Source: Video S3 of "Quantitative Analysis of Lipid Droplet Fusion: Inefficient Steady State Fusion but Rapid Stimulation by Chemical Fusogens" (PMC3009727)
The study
The authors film lipid droplets, the organelles that store neutral lipid inside a single phospholipid layer, in living fibroblasts and adipocytes. They ask how droplets behave under normal growth conditions and after adding various drugs, mostly kinase inhibitors and receptor blockers.

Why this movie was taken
It is one of the drug treatments in 3T3-L1 adipocytes (mouse fat cells differentiated in culture), which contain large lipid droplets, 5–10 µm across. The cells are treated with 50 µM H-89, an inhibitor of protein kinase A and several other kinases. It is brightfield with no fluorescent marker; droplets are seen as round bodies. Single panel, 1 frame per 10 s, 180 frames; printed clock 0 to 29 min. Scale bar 20 µm. Black outlines labelled "Nucleus" are drawn on the first frame. The exact moment of drug addition relative to the first frame is not stated for this movie.

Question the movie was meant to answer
Do the lipid droplets, or the cells, change during H-89 treatment, and if so how, when and where?

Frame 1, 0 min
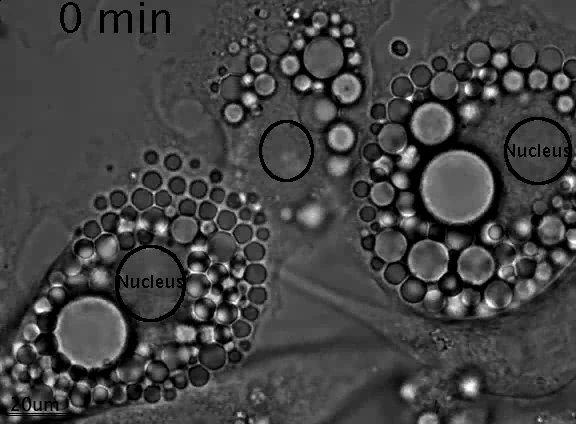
These are 3T3-L1 adipocytes, cells specialised to store triglyceride and release it on demand. Each lipid droplet is a neutral-lipid core under a single phospholipid layer and, as known from other work, a protein coat rich in perilipin. Surface tension rounds the droplet, while the coat and phospholipids help keep neighbours from merging. When hormones raise cAMP, protein kinase A phosphorylates perilipin and hormone-sensitive lipase, giving lipases access to the core. H-89 should dampen that signal, but at 50 µM it also hits other kinases, including ROCK, which controls actomyosin contraction, so any response cannot be pinned on PKA alone.

At clock 0 the cells look intact and well spread. Three adipocytes hold many droplets around a clear perinuclear region, and two of them each carry one giant droplet, roughly 21 µm by the scale bar, beside the nucleus. Smaller droplets crowd the cell margins, touching yet keeping separate, mostly round outlines, so contact alone has not merged them. Differences in droplet brightness probably reflect height relative to focus rather than composition. The size range suggests earlier growth or merging, but one frame cannot show which, and the drug may already be present. What to watch is whether droplets shrink, move or fuse, and whether the cells retract.

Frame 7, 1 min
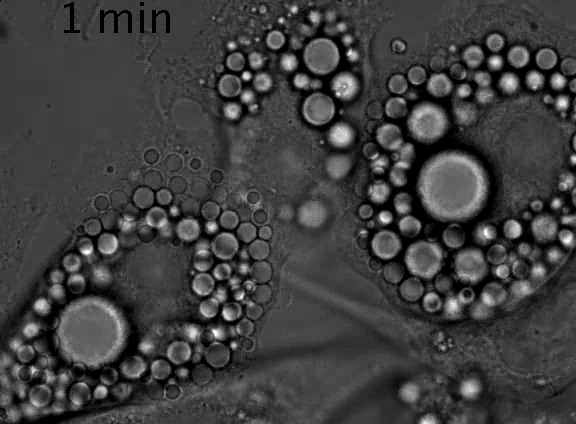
The adipocytes keep their lipid stores essentially intact through this first minute. Both giant droplets remain round and about the same size beside the nuclei, and most neighbouring droplets can be followed individually, with no clear fusion. That suggests their phospholipid and protein coats still keep touching droplets apart, although a minute is too short to judge slow lipolysis.

Many marginal droplets change from dark to pale or bright together, and debris outside the cells changes too, so a focus shift is the likely cause rather than altered lipid. This supports the earlier reading of brightness as height.

Droplets in the two larger adipocytes also shift slightly as groups, by about 1 µm toward the space between the cells, while keeping their order. Slight cell spreading or relaxation of cortical tension, perhaps through ROCK inhibition, could do this, but the focus change makes it uncertain. The cells show no obvious retraction.

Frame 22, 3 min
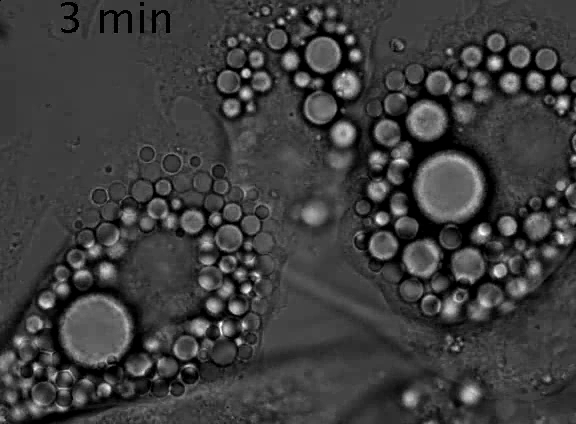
The adipocytes are slowly rearranging their droplets without visibly merging them. In the left adipocyte, the inner rows on the far side of the nucleus from the giant droplet shift outward by about 2–3 µm, while the outermost marginal droplets and the giant droplet move less. In the right adipocyte, the giant droplet and its neighbours move about 1–2 µm toward the left cell, while several droplets at that margin barely move. This gradual, uneven movement argues against stage drift and supports the earlier suggestion that the cells shift droplets in groups. Softening of the actomyosin cortex through ROCK inhibition could let the crowded droplets redistribute, though ordinary cell movement would look similar.

The left giant droplet appears only 1–2% wider, and the right giant widens by the same fraction over the same minutes, so a small focus change shared by both cells explains this better than uptake of lipid. Bright, straight borders between some neighbours near the cell's edges suggest tight packing, with the droplets still separate. Neither lipid breakdown nor clear cell retraction is visible yet.

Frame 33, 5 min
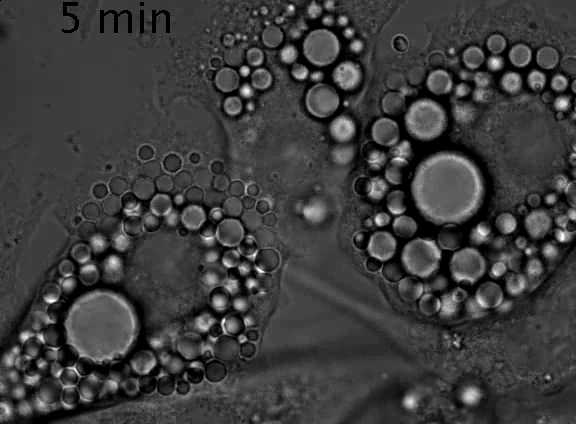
The left adipocyte is shifting its lipid store as a body. Its giant droplet, which lagged earlier, moves steadily about 2 µm toward the nucleus at unchanged size, and its neighbours along that flank travel with it. Beyond the nucleus, the inner droplet rows press outward against an outermost row that barely moves. Several droplets near this margin become thin-outlined and faintly polygonal, as expected where droplets are pressed together. The store as a whole hardly spreads: it lengthens slightly toward the upper cell and shortens slightly along the axis of its tapered end, so this looks more like reshaping and packing than flattening. The thin outlines may partly reflect droplet height.

The upper adipocyte's larger droplets shift about 2 µm away from the left cell, while the right giant droplet moves less than 1 µm, which rules out stage drift. Uneven actomyosin tension could move the stores this way, perhaps altered through ROCK, though ordinary cell movement remains possible. Tightly pressed droplets still keep their boundaries, with no clear fusion or shrinkage, so their coats apparently resist merging.

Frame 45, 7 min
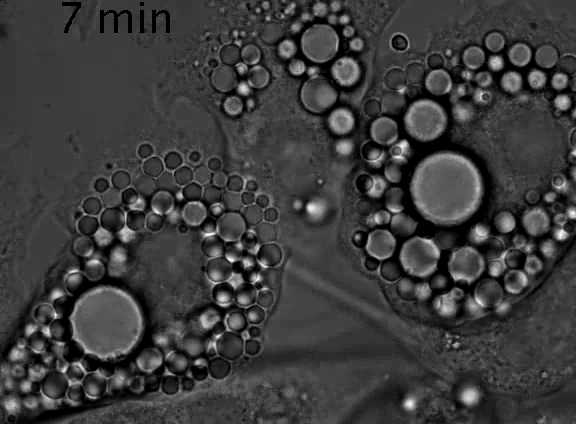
The left adipocyte keeps carrying its lipid store toward the nucleus and the far margin. Its giant droplet travels about another 2 µm at unchanged diameter, and the droplets along the flank facing the right cell advance by a similar amount, while the outermost row moves less than 1 µm. The store is therefore packing up against a margin that holds its place, rather than spreading beyond it. The upper adipocyte's large droplets also drift 1–2 µm away from the left cell, yet the right cell's giant droplet barely moves, so each cell is probably remodelling its own cytoskeleton. Altered actomyosin under H-89 would fit, but so would ordinary migration.

Droplet outlines sharpen gradually through these minutes, most in the left cell, a little in the right and hardly at all in the upper. A single focus step would not act so unevenly, so small changes in droplet height in the left cell, on top of slow focus drift, are likelier. Crisper outlines show closely packed, faintly polygonal neighbours that still keep separate boundaries. No fusion, shrinkage or cell retraction is evident.

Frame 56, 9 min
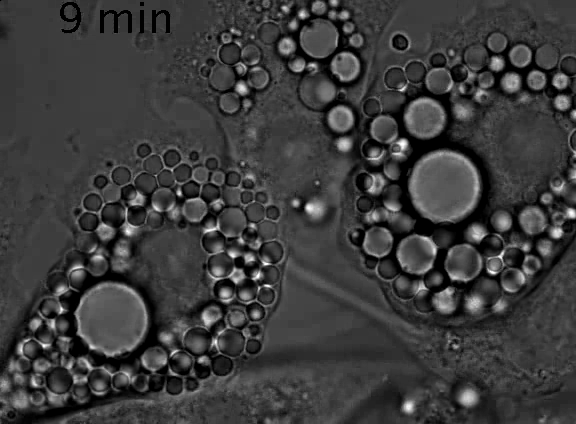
The left adipocyte is now packing its lipid store more tightly from the tapered end. Its giant droplet creeps about another 2 µm toward the nucleus at unchanged diameter, and the droplets in the tapered end advance by a similar amount while the rows beyond the nucleus move slightly less, so the store shortens a little along this axis instead of spreading. Along the flank it is leaving, one or two droplets that were not distinguishable before gradually gain clear outlines beside those already there. They could have come from another height or have moved in from the tapered end; new droplets could hardly reach this size in two minutes.

Droplets near the right cell's lower margin also sharpen, so slow focus drift may contribute. Uneven cytoskeletal tension or loosening adhesion under H-89 could move the store this way, though ordinary cell movement is not excluded.

The giant droplet's rim is notched where small neighbours touch it, perhaps slight indentation from crowding or their optical overlap. Either way, the droplets stay separate, with no clear fusion or shrinkage. The upper cell's large droplets continue 1–2 µm away, while the right giant droplet shifts about 1 µm or less.

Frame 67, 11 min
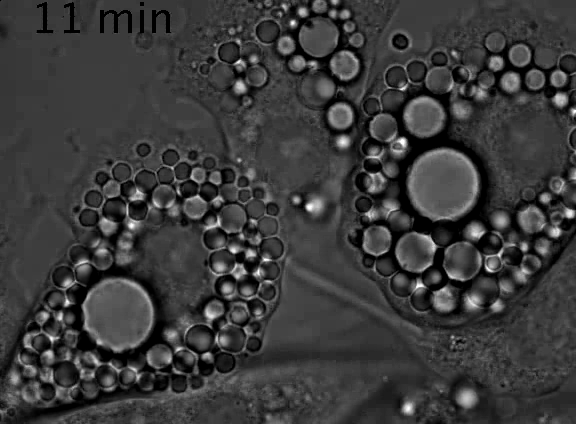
The left adipocyte is now drawing lipid store from its tapered end toward the nucleus. Droplets in that end move about 3 µm inward, and the giant droplet follows by about 2.5 µm with no change in diameter, while the rows beyond the nucleus shift about 1 µm. The clear perinuclear region narrows slightly as the giant droplet encroaches. More distinct droplets appear in the tapered end, which runs out of view, so some probably travelled in from there. This graded movement fits cytoplasm being pulled or pushed from the tail, perhaps by uneven actomyosin tension or weakened adhesion under H-89, though ordinary tail retraction would look similar.

In the upper and right cells, some droplets fade as others sharpen, suggesting small individual height changes. The upper cell's drift slows to about 1 µm or less, and the right giant droplet barely moves. Touching droplets still keep their boundaries, with no clear fusion or shrinkage.

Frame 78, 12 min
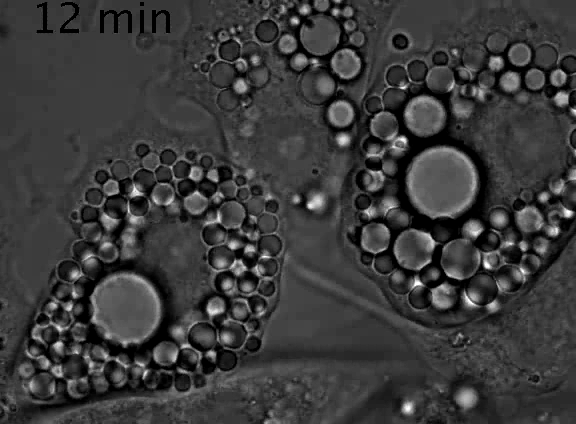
The left adipocyte keeps emptying its tapered end, and now somewhat faster. Droplets there move about 4 µm toward the nucleus, the flank droplets and the giant droplet follow by about 3 µm, and the rows beyond the nucleus shift only about 1 µm. The movement is steady rather than a single jerk, and the droplet-filled part of the tail pulls back. This strengthens the tail-retraction reading over simple flattening. Weakened adhesion or uneven actomyosin tension under H-89 may contribute, but the movie cannot separate these from ordinary retraction.

The giant droplet keeps its diameter while narrowing the clear perinuclear region further. Its rim looks scalloped where small droplets crowd the tail side and smooth toward the nucleus. Pressure from behind could indent it, although neighbours touch it mainly there, so optical overlap remains possible.

The right cell's giant droplet shifts about 1 µm. A few droplets in all three cells sharpen or fade, probably changing height. No clear fusion or shrinkage is visible, so crowding alone still does not merge the droplets.

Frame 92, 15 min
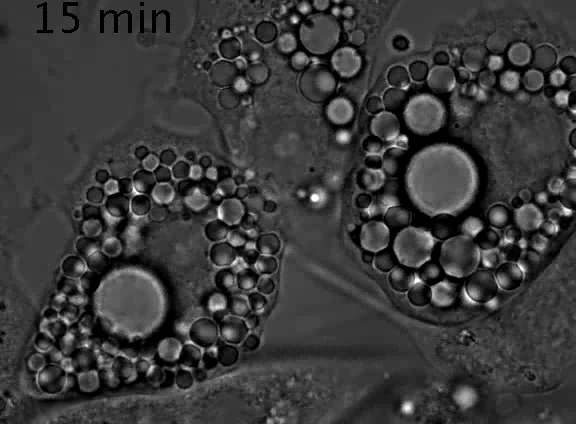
The left adipocyte keeps drawing its tapered end in. Droplets there move about 3-4 µm toward the nucleus and the giant droplet follows by about 2 µm, while the rows beyond the nucleus shift only about 1 µm. The right cell remains nearly still, so tail retraction remains the best reading, with weakened adhesion or uneven actomyosin tension under H-89 as possible contributors.

The first fusions probably happen now, at the crowded tail side. Just before 15 min a small droplet overlapping a squarish one in the tail disappears between two frames. At 15 min the roughly 5 µm droplet notching the giant's rim vanishes within one 10 s step: the rim there rounds out, its centre moves very slightly toward the lost neighbour, and nearby small droplets slide into the space. A partner that size would add only 1–2% to the giant's volume, so its diameter should hardly change. Neighbours slipping out of overlap remain possible, but would not so readily explain the rounding, the shift and the refilled gap together. At the margin facing the right cell, one or two pale droplets also become indistinguishable, yet no neighbour clearly enlarges, so they may have changed height. The coats therefore probably no longer prevent every merger. Overall shrinkage from lipolysis is not evident.

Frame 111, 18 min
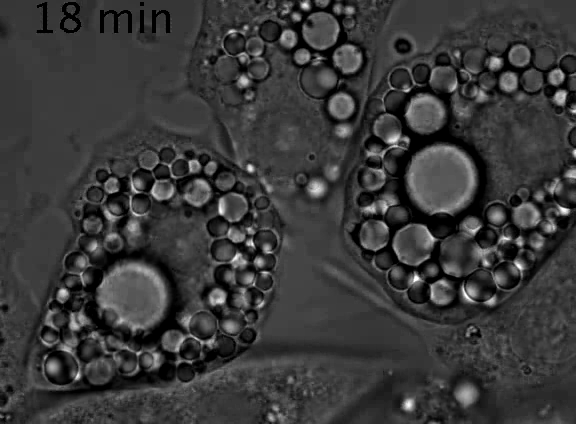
The left adipocyte is now merging droplets, first in its tapered end. At 16 min a squarish droplet of about 6-7 µm is caught drawn out toward its neighbour, and ten seconds later it is round and 7-8 µm wide. Near 17 min its corner neighbour steps from about 9 to 10-11 µm as an adjoining smaller droplet disappears. Beyond the nucleus, several small droplets near the margin facing the upper cell join into one round body between 16 and 17 min, and near 18 min two more clusters become single droplets, one previously irregular and overlapped. Elongation, rounding and neighbour loss within ten seconds fit surface-tension-driven coalescence better than slow lipid synthesis, although height changes may contribute to single cases.

Fusion conserves lipid while reducing surface area, so it is distinct from lipolysis. H-89 may alter the perilipin-phospholipid coat, directly or through kinases; tail crowding may help, but mergers outside the tail show it is not the only site, and many touching droplets remain separate.

The tail keeps moving inward by about 4 µm and the giant droplet by about 2 µm. The cell also draws in its thin margin next to the upper cell, where straggling droplets give way to a smooth outline by 18 min, so retraction now involves more than the tail.

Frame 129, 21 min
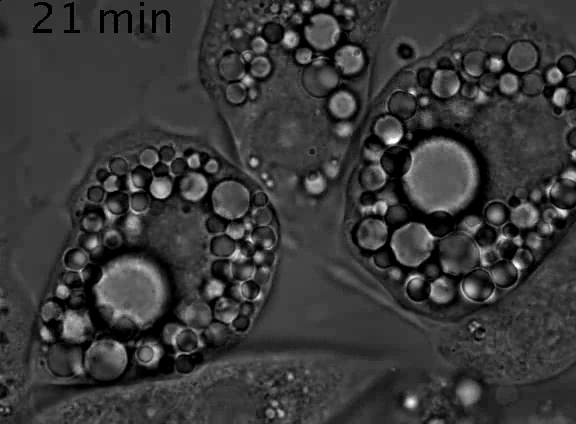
Coalescence now spreads through the left adipocyte and into the right one. The clearest case comes just before 21 min in the right cell: a roughly 13 µm droplet touching the giant one disappears while the giant widens by about 8% and shifts about 1 µm toward it, as expected if it took in its neighbour's whole volume. That conserves lipid, so it is not lipolysis, and its abruptness fits surface-tension-driven fusion better than slow core-lipid transfer, known from other work to take much longer.

From about 20 min, the left cell's tail droplet expands in two steps from about 9 to 12.5 µm, and a marginal one beyond the nucleus from about 9 to 11 µm, as adjoining droplets vanish. In the right cell's upper row a droplet steps from about 7 to 9 µm near 20.5 min, and two droplets at its lower margin become one soon after. The upper cell shows no clear merger: one of its dark droplets fades gradually without any neighbour enlarging, which fits a change of height.

Because the right cell hardly moves, tail crowding is not required. H-89 has probably weakened the droplet coat, through kinases or by acting on the surface directly, but many touching droplets still stay separate.

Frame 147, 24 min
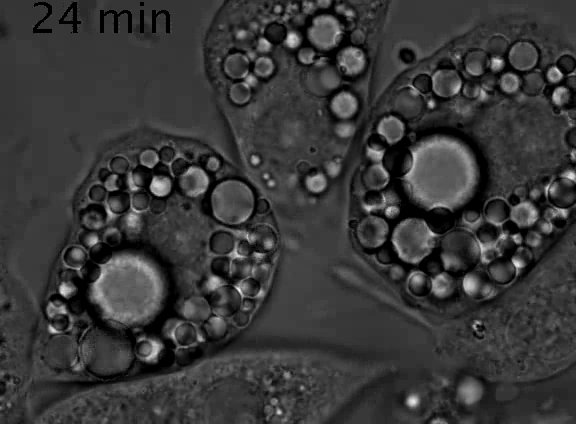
The adipocytes keep merging droplets, most clearly in the left cell. Near 22 min a squarish droplet of about 8 µm in the tail disappears within one 10 s step and the giant droplet most likely takes it in: the giant's centre jumps about 1 µm straight toward the lost neighbour, close to what that volume would produce, while the other tail droplets hardly grow. Between 23 and 23.5 min the droplet overlapping the giant's rim also vanishes, and the neighbouring tail droplet widens from about 12.5 toward 17 µm. The lost neighbour would bring it to only about 14 µm, so flattening, focus or an unseen partner probably adds the rest.

Beyond the nucleus, a marginal droplet grows from about 11 to 13 µm as two small neighbours disappear, and another widens from about 7 to 9 µm. Such gains beside losses fit coat failure and fusion rather than net lipid synthesis or lipolysis.

The rim droplet was briefly seen whole over the giant, so that notch at least is partly overlap. The inward pull on the tail has slowed, yet fusion continues, further separating it from retraction. Many touching droplets remain separate, so H-89's probable effect on the coat is uneven.

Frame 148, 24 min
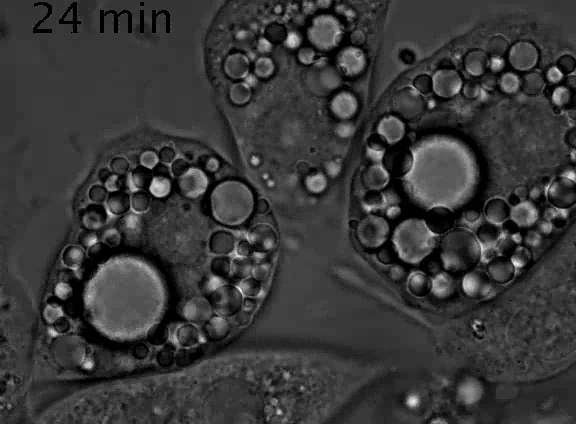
The left adipocyte's giant droplet has now fused with the roughly 17 µm tail droplet, the largest and clearest coalescence so far. Between these frames, both within the same clock minute, the tail droplet disappears, while the giant widens by about 16%, from about 21 to 24 µm, close to what its partner's full volume would add, and its centre shifts about 3 µm toward the lost partner. The other two cells barely change, so a focus shift cannot explain this. Lipid is conserved and surface area falls, so this is neither lipolysis nor slow core-lipid transfer.

The giant is already round, as expected when surface tension pulls a low-viscosity oil into a sphere. Nearby droplets slide into the vacated space, showing that the cytoplasm yields readily.

The partner itself grew by earlier mergers, so fusion is cascading lipid into fewer, larger stores. H-89 has probably weakened the droplet coat, but smaller touching neighbours still stay separate, so contact alone remains insufficient.

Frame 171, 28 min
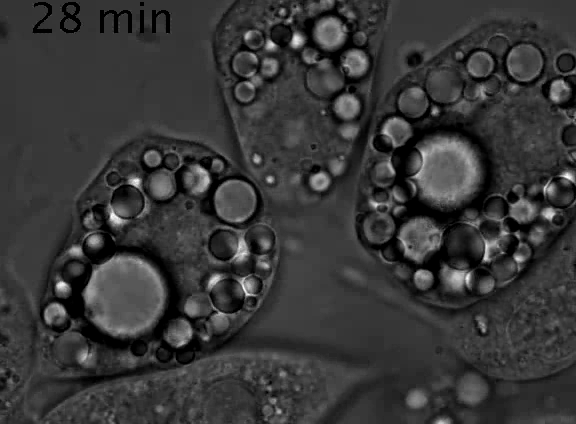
The adipocytes are now merging even their small, crowded droplets. In the left cell, the rows along the margin and beside the giant coalesce in a burst. One droplet grows from about 7 to 9 µm between 25 and 26 min, and three more of about 9 µm replace clusters of smaller ones by 27 min. The squarish droplet beside the nucleus also enlarges and rounds up by 28 min. I had suggested that small touching neighbours resist merging, but this shows they were mostly delayed.

In the right cell's upper row, a droplet grows from about 9 to 11 µm near 27 min as two neighbours vanish, a close volume match. At 28 min a second burst follows there: a small dark droplet in that row disappears as its neighbour becomes an 11 µm pale one, and a large lower droplet takes in a small one at its rim. A 9 µm droplet touching the giant is also lost, but the giant neither widens nor shifts toward it as that volume would require, so where it went is unclear. In the upper cell the larger droplets stay separate; only two tiny bodies at its tip become one.

Each merger probably brings new surfaces into contact, helping the cascade continue where H-89 has weakened the coats. The cells stay attached, with no obvious net lipid loss, so this remains fusion rather than lipolysis or cell rupture.

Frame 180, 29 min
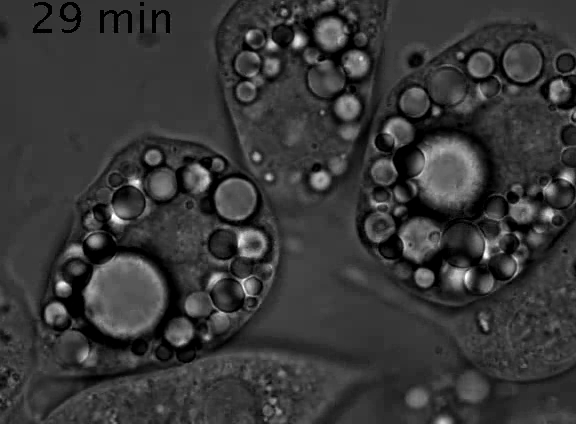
The adipocytes are still consolidating lipid as the movie ends, most clearly in the right cell. In its upper row, a 6 µm droplet vanishes while a neighbour widens from about 11 to 12 µm and shifts toward it. A pale 6 µm droplet also disappears as the adjoining droplet widens slightly and moves its way. At the lower margin, a droplet rounds up and grows from about 7 to 8 µm as its small neighbour is lost. These gains roughly match the missing volumes, supporting fusion over lipolysis. The left cell probably adds one small merger near its upper margin.

One left-cell marginal droplet abruptly turns bright without enlarging, so it probably changed height. Both giants stay the same size, and the cells remain attached.

Overall, clear coalescence began only after about 15 min, in the left cell's tail, then spread through the left and right cells; the sparser droplets of the upper cell stayed almost all separate. That delay fits gradual weakening of droplet coats under H-89, but without an untreated comparison here, neither the drug's role nor its kinase target is proven.

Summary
Adipocytes store neutral lipid in droplets whose phospholipid-protein coats normally keep touching neighbours apart. For the first 14 min or so, the droplets moved in groups but stayed separate despite tight, faintly polygonal packing. The left cell drew its tapered end inward, carrying its giant droplet toward the nucleus and compacting its lipid store.

Coalescence began near 15-16 min in that cell, with small droplets in the tail, spread beyond its nucleus by 17-18 min, and was clear in the right cell by about 20-21 min. The upper cell, with sparser droplets, showed no clear merger among its larger droplets. Neighbours vanished as others enlarged and rounded within ten seconds, often with roughly matching volumes. Within clock minute 24, the left giant grew from about 21 to 24 µm by absorbing an approximately 17 µm partner that earlier mergers had enlarged. Small crowded droplets followed at 25-29 min, leaving far fewer, larger droplets.

The cells also lost thin spread margins and gained compact, sharply bounded outlines, beginning by 18 min next to the upper cell and obvious by 24 min. Surface tension drives fusion once a coat fails. H-89 could weaken coats and alter cell tension or adhesion, but neither was tested here. ROCK inhibitors reduce contraction in other cells (PMC9888688), so lost ROCK activity alone does not readily explain cells pulling in.

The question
Yes, both change. Droplets coalesce after a delay, first near 15-16 min in the left cell's tapered end, then across the left and right cells until 29 min. The 0, 7 and 12 min frames show crowded separate droplets; 24 and 29 min show fewer, larger ones and the left giant enlarged after taking in its partner. The cells also pull in their thin margins, visible from about 18 min, without visible rupture.

The movie answers clearly whether, when and where droplets change, and mostly how: fusion, without evident net lipid loss. Individual small mergers remain uncertain because height changes can hide droplets. It does not establish H-89's causal role or target, lacking an untreated comparison and a stated addition time.

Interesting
First, cell retraction accompanies fusion. The compact outlines are clear; a causal link is a guess. Crowding might force contacts, but the nearly stationary right cell also fused droplets, and in the same paper's SR 59230A movie a thinly spread cell fused whole droplet clusters while staying flat, so retraction is probably not required. Imaging a membrane marker alongside droplets, with a specific ROCK inhibitor or vehicle control, could separate the two.

Second, fusion starts late and then spreads within minutes. This could mean gradual coat loss, or slow drug build-up at droplet surfaces. I am fairly sure of the timing, unsure of the cause. Filming tagged perilipin and a phospholipid probe from a known addition time, while comparing doses and selective PKA inhibitors, would test it.

Third, susceptibility is uneven: the upper cell keeps its larger droplets separate, though several touch, while many touching droplets elsewhere persist for minutes before merging. Contact may be necessary but coat composition may set timing. Confidence is moderate, since only three cells are followed. Three-dimensional tracking of contact duration, droplet size and perilipin density before each merger could tell which predicts fusion.

